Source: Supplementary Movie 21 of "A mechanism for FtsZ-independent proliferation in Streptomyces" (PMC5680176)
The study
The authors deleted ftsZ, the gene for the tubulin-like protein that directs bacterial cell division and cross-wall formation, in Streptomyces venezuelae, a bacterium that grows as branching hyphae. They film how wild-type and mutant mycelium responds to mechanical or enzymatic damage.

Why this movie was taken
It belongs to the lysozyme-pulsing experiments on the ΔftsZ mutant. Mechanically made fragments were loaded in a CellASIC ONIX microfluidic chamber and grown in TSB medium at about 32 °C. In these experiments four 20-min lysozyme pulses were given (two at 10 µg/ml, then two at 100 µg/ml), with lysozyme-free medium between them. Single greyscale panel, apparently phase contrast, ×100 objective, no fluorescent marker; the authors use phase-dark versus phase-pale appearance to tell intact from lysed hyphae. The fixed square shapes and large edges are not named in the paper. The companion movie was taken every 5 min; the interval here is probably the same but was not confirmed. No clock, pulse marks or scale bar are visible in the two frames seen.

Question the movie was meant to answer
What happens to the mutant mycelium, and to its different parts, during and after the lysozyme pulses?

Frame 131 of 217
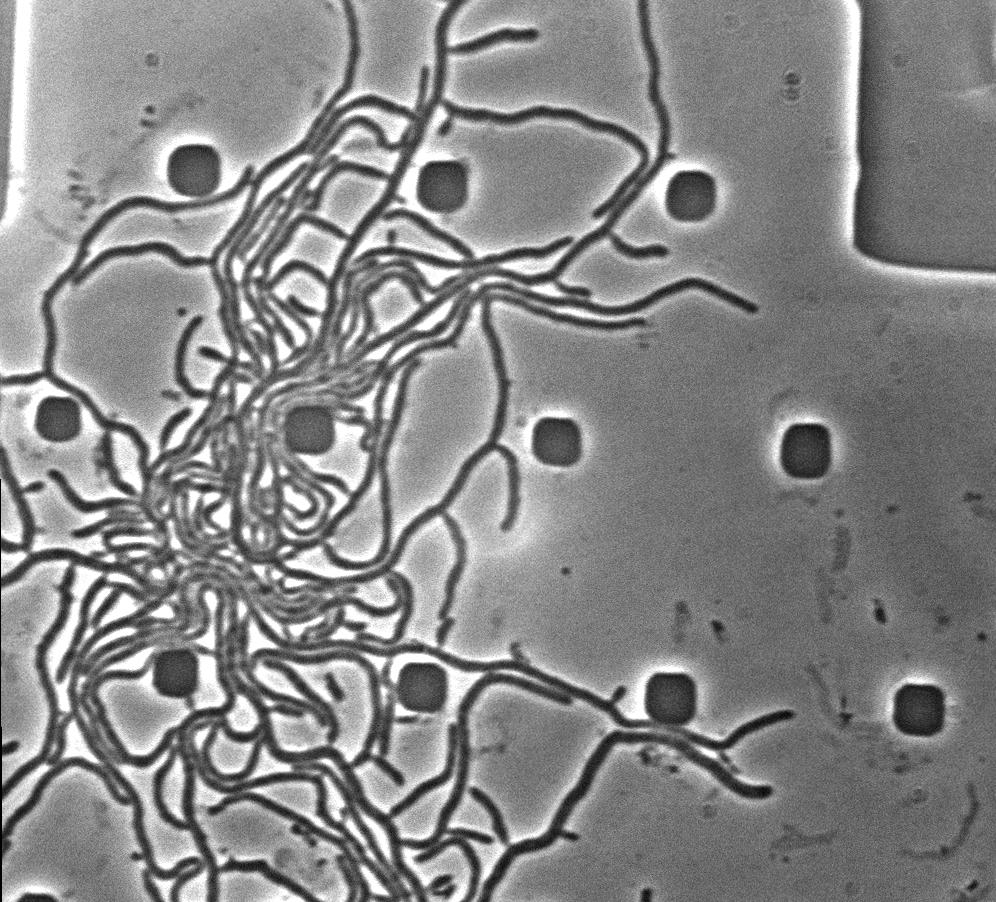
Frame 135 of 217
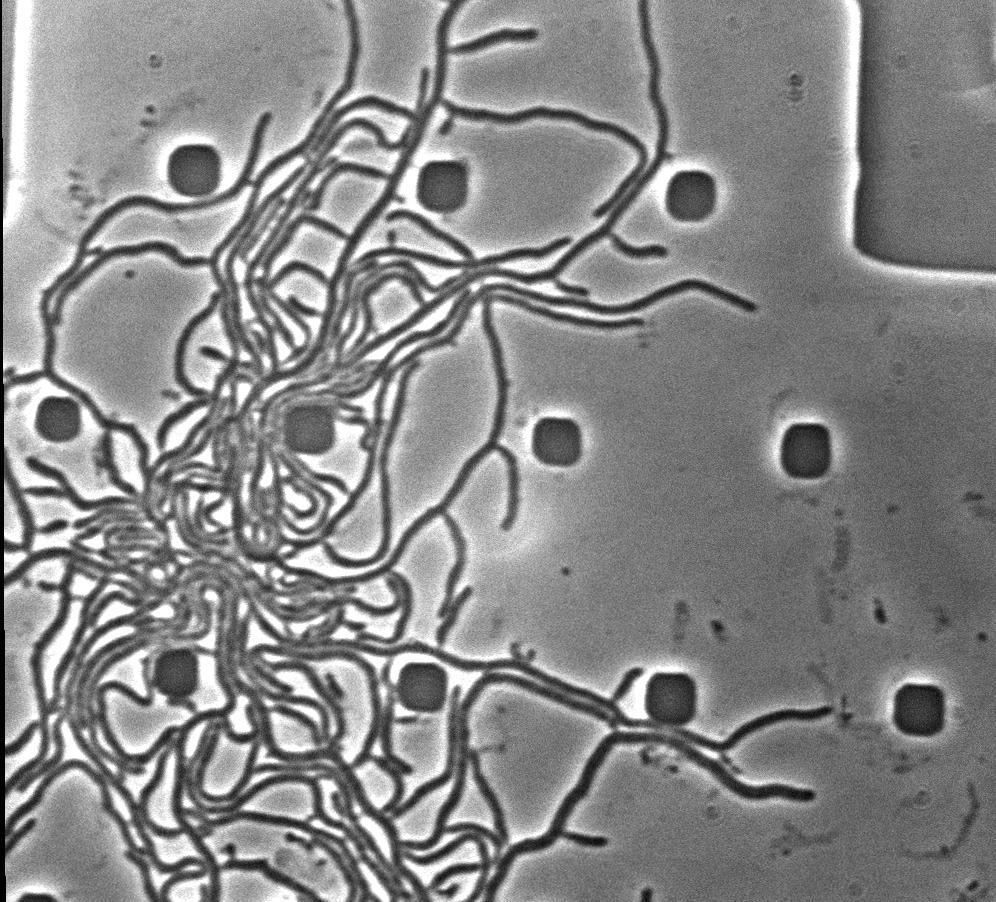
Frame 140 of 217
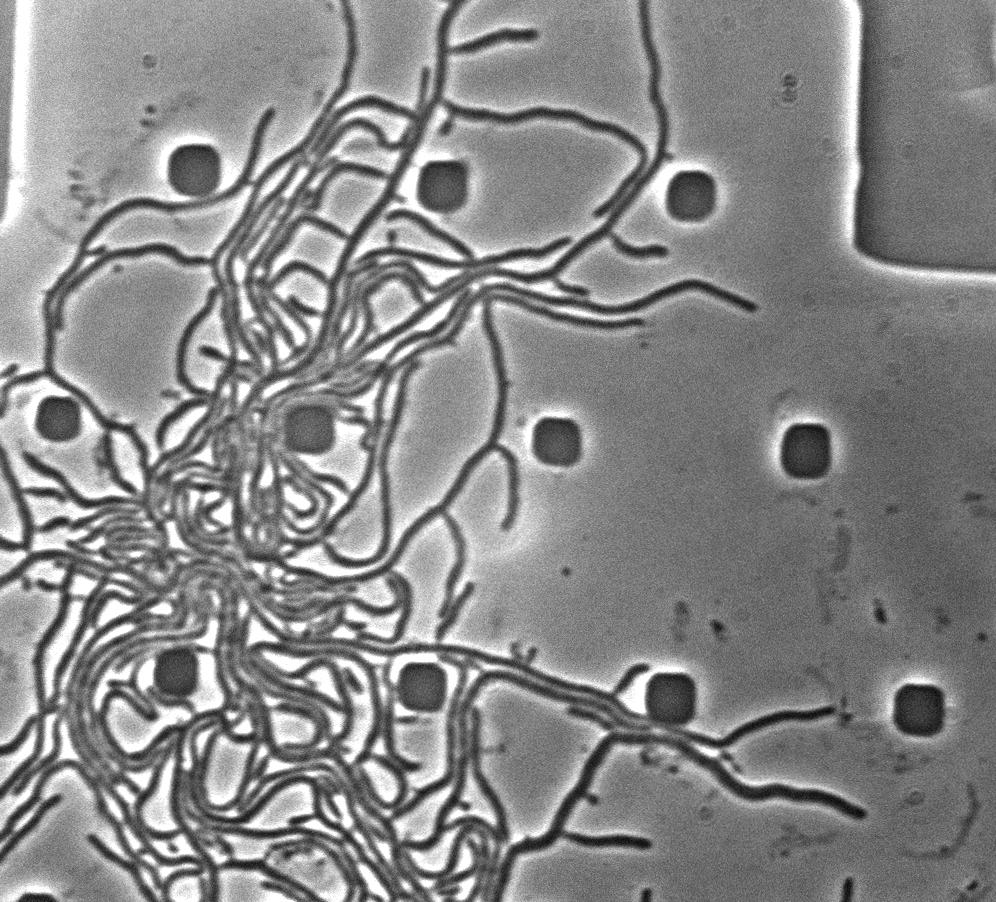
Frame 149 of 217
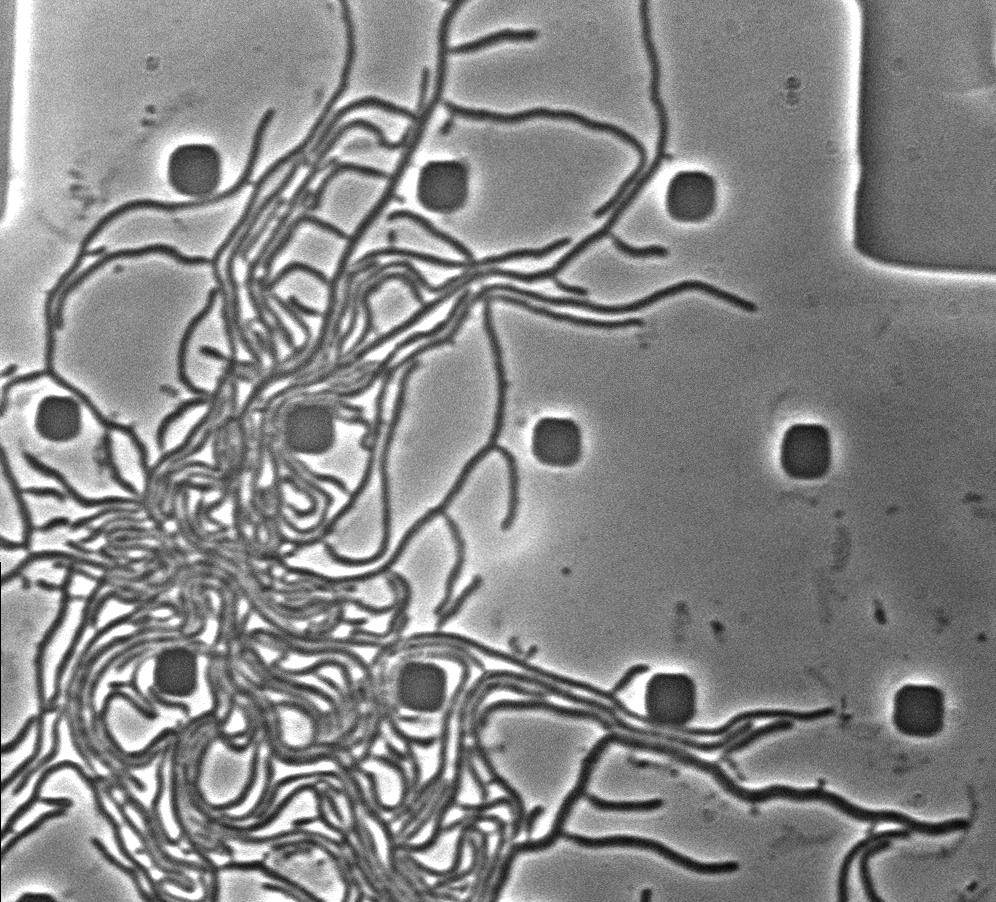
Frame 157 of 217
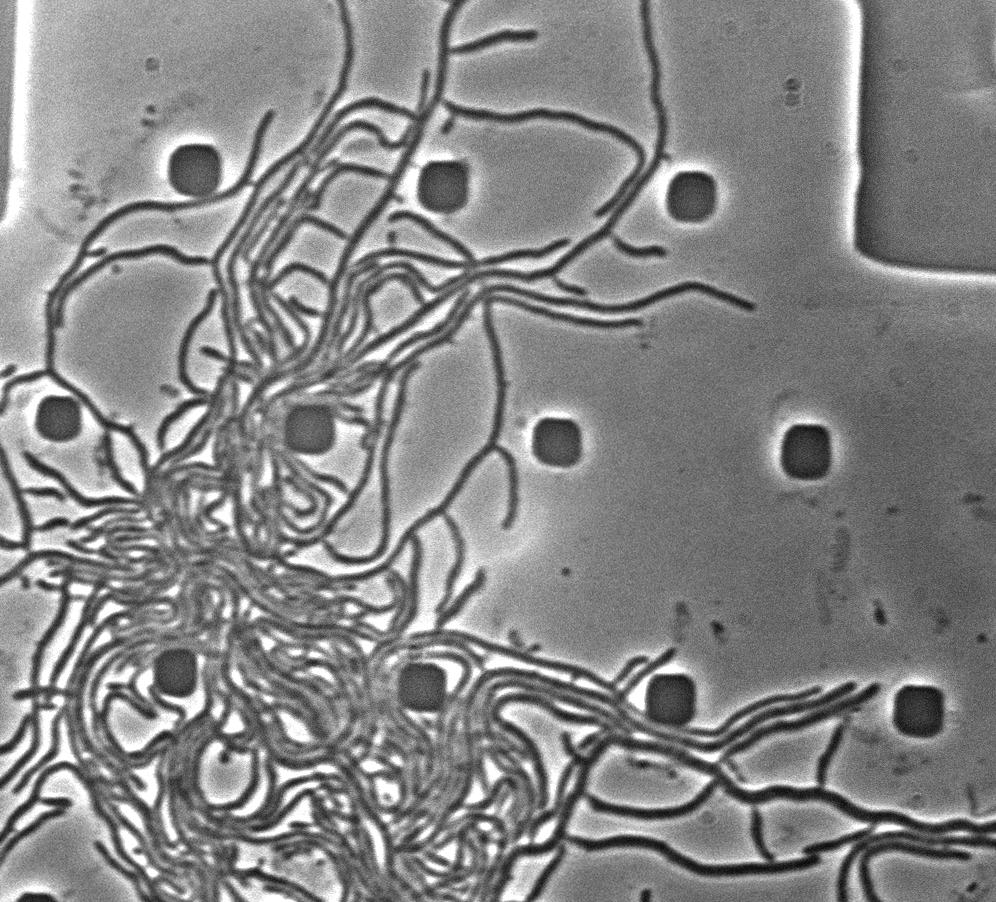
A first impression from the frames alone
One network stops growing in stages, stays phase-dark for many frames, then lyses first while an intermingled neighbour keeps growing. The upper-right tips stop within a frame or two of frame 130. The leader from the tangle nearly stops by about 140 and the upper-left tip by about 149. The hypha entering from below, beside the stopped leader in the same medium, keeps growing until about 160. The stopped network then pales first (163-172). Arrest and lysis therefore follow network membership more closely than position, which a purely external dose would not explain. The stepwise spread could be an internal signal or loss (turgor, membrane potential, precursors, prophage or toxin) moving through cytoplasm that lacks septa. Early sublethal lysozyme damage is another candidate. The arrest is seen; the cause and the full connectivity of the network are inferred.

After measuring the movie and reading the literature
Linked threads stop growing together, then fade
In a Streptomyces mutant lacking cross-walls, traceable growing tips from one starting fragment stop within about ten minutes of each other, touching tips from a second fragment grow for about 30 minutes more, and the stopped threads turn pale only hours later; why they stop was not tested.

What could not be tested comes first: pulse times are not published, no lysozyme-free mutant movie was opened, and nothing here measures turgor. The timing is seen; the cause is not.

The first reader saw a real event but grouped it wrongly. Two separate fragments grow in mid-field. The right one gives the upper-right leaders and the arch; the left one gives the upper-left leader, the left side and the leader from the tangle. Other hyphae enter from below.

Upper-right growth falls from 1034 new dark pixels at frame 129 to 180 at 131. The upper left goes from 525 to 97 at 136-137. The lower right lasts to 160. Of hand-picked tips, 11 of 12 from the right fragment last grow at 129-130; nine from the left fragment stop at 135-136, including the two thought to stop near 140 and 149. One stub first listed with the left fragment stops at 130; a closer view suggests it comes from the right. An automatic tip list gives 10 of 10 at 128-130 in right-fragment territory and 5 of 7 at 135-136 in left-fragment territory. The two exceptions, and several early stops among lower hyphae, lie in crowded places. Touching branches of the two fragments stop about 30 min apart, so position is a poor explanation.

Stopped hyphae fade slowly for over two hours, then faster after about 163; a lower-right segment stays dark to about 178. No focus jump or repeated frame marks the stops.

Three of three other mutant pulse movies show a sudden stop before paling. In the one with two visible founders they stop about eight frames apart, the first less cleanly. The one wild-type movie does not arrest.

The simplest account is that a network without cross-walls is one cell, so damage anywhere affects every tip. Pulses may trigger each stop, but networks in one medium would still have to fail at different times. A toxin or prophage is not excluded.

The source paper already says that some mutant colonies under continuous lysozyme stopped growing 'as if turgor was lost' but stayed dark. Its pulse figures, Fig. 3a and Supplementary Fig. 5, show survival, not arrest. E. coli can also leak protein while staying dark. What remains new is modest: the stop sorts two touching networks by founder and precedes visible lysis by hours.

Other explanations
1. Pulses near 130, 136 and 160 each stopping the most sensitive network. For: four pulses were given; Movies 22 and 24 arrest at similar frame numbers (about 89 and 90-93), though a shared run is unknown. Against: same medium, and 30 min is tight for two separated 20-min pulses. It could set timing but still needs network-specific failure. About 35% as trigger of timing; compatible with the main explanation.
2. Dose by position, crowding or nutrients. Against: touching tips stop about 30 min apart; isolated and crowded F2 tips stop together. About 5%.
3. Toxin, prophage or regulatory signal in shared cytoplasm. Not excluded by anything measured; not required. About 10-15%.
4. Signal moving stepwise through one network. Against: the steps fall on two founders, with no order visible within F2 at 5 min resolution. About 3%.
5. Focus, splice or segmentation artefact. Against: neighbours grow through each step; no duplicates or jump. About 2%; individual crowded endpoints can still be wrong.

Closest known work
PMC5680176 (source, opened) is nearest: whole mutant colonies stop growing yet stay dark under continuous lysozyme. Left as new: that in a pulse movie two founders in contact stop at different times, each nearly at once, and that this precedes paling by hours.
PMC3869158 (opened by keyword): E. coli lacking mechanosensitive channels, after osmotic downshock, can leak GFP and stay phase dark. Same separation of leakage from paling; different organism, stress and timescale (seconds).
PMC8748795 (opened by keyword): S. venezuelae without sepX lacks cross-walls, with frequent lysis and Z-ladders throughout the mycelium. Same network-wide behaviour; no synchronous tip arrest in passages read.
PMC4990651, PMC4909990 (abstracts only): propose cross-membrane compartments in Streptomyces. Network-wide arrest gives no sign of a functional barrier in these two networks; that is inference.

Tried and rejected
First automatic endpoint list was swamped by crossings; replaced by hand-picked tips and then by a filtered automatic list, which supports F2 fully and F1 with two exceptions. No flow or pressure signature of pulses found, but without a known pulse as positive control this shows nothing about pulse times. The wild-type growth trace is noisy but has no sudden stop before the final crowded frames. First Movie 41 measurement used the wrong colour channel, redone. One lower contrast box unusable. 'New growth' in the middle box at 157-160 is probably hyphae being shoved.

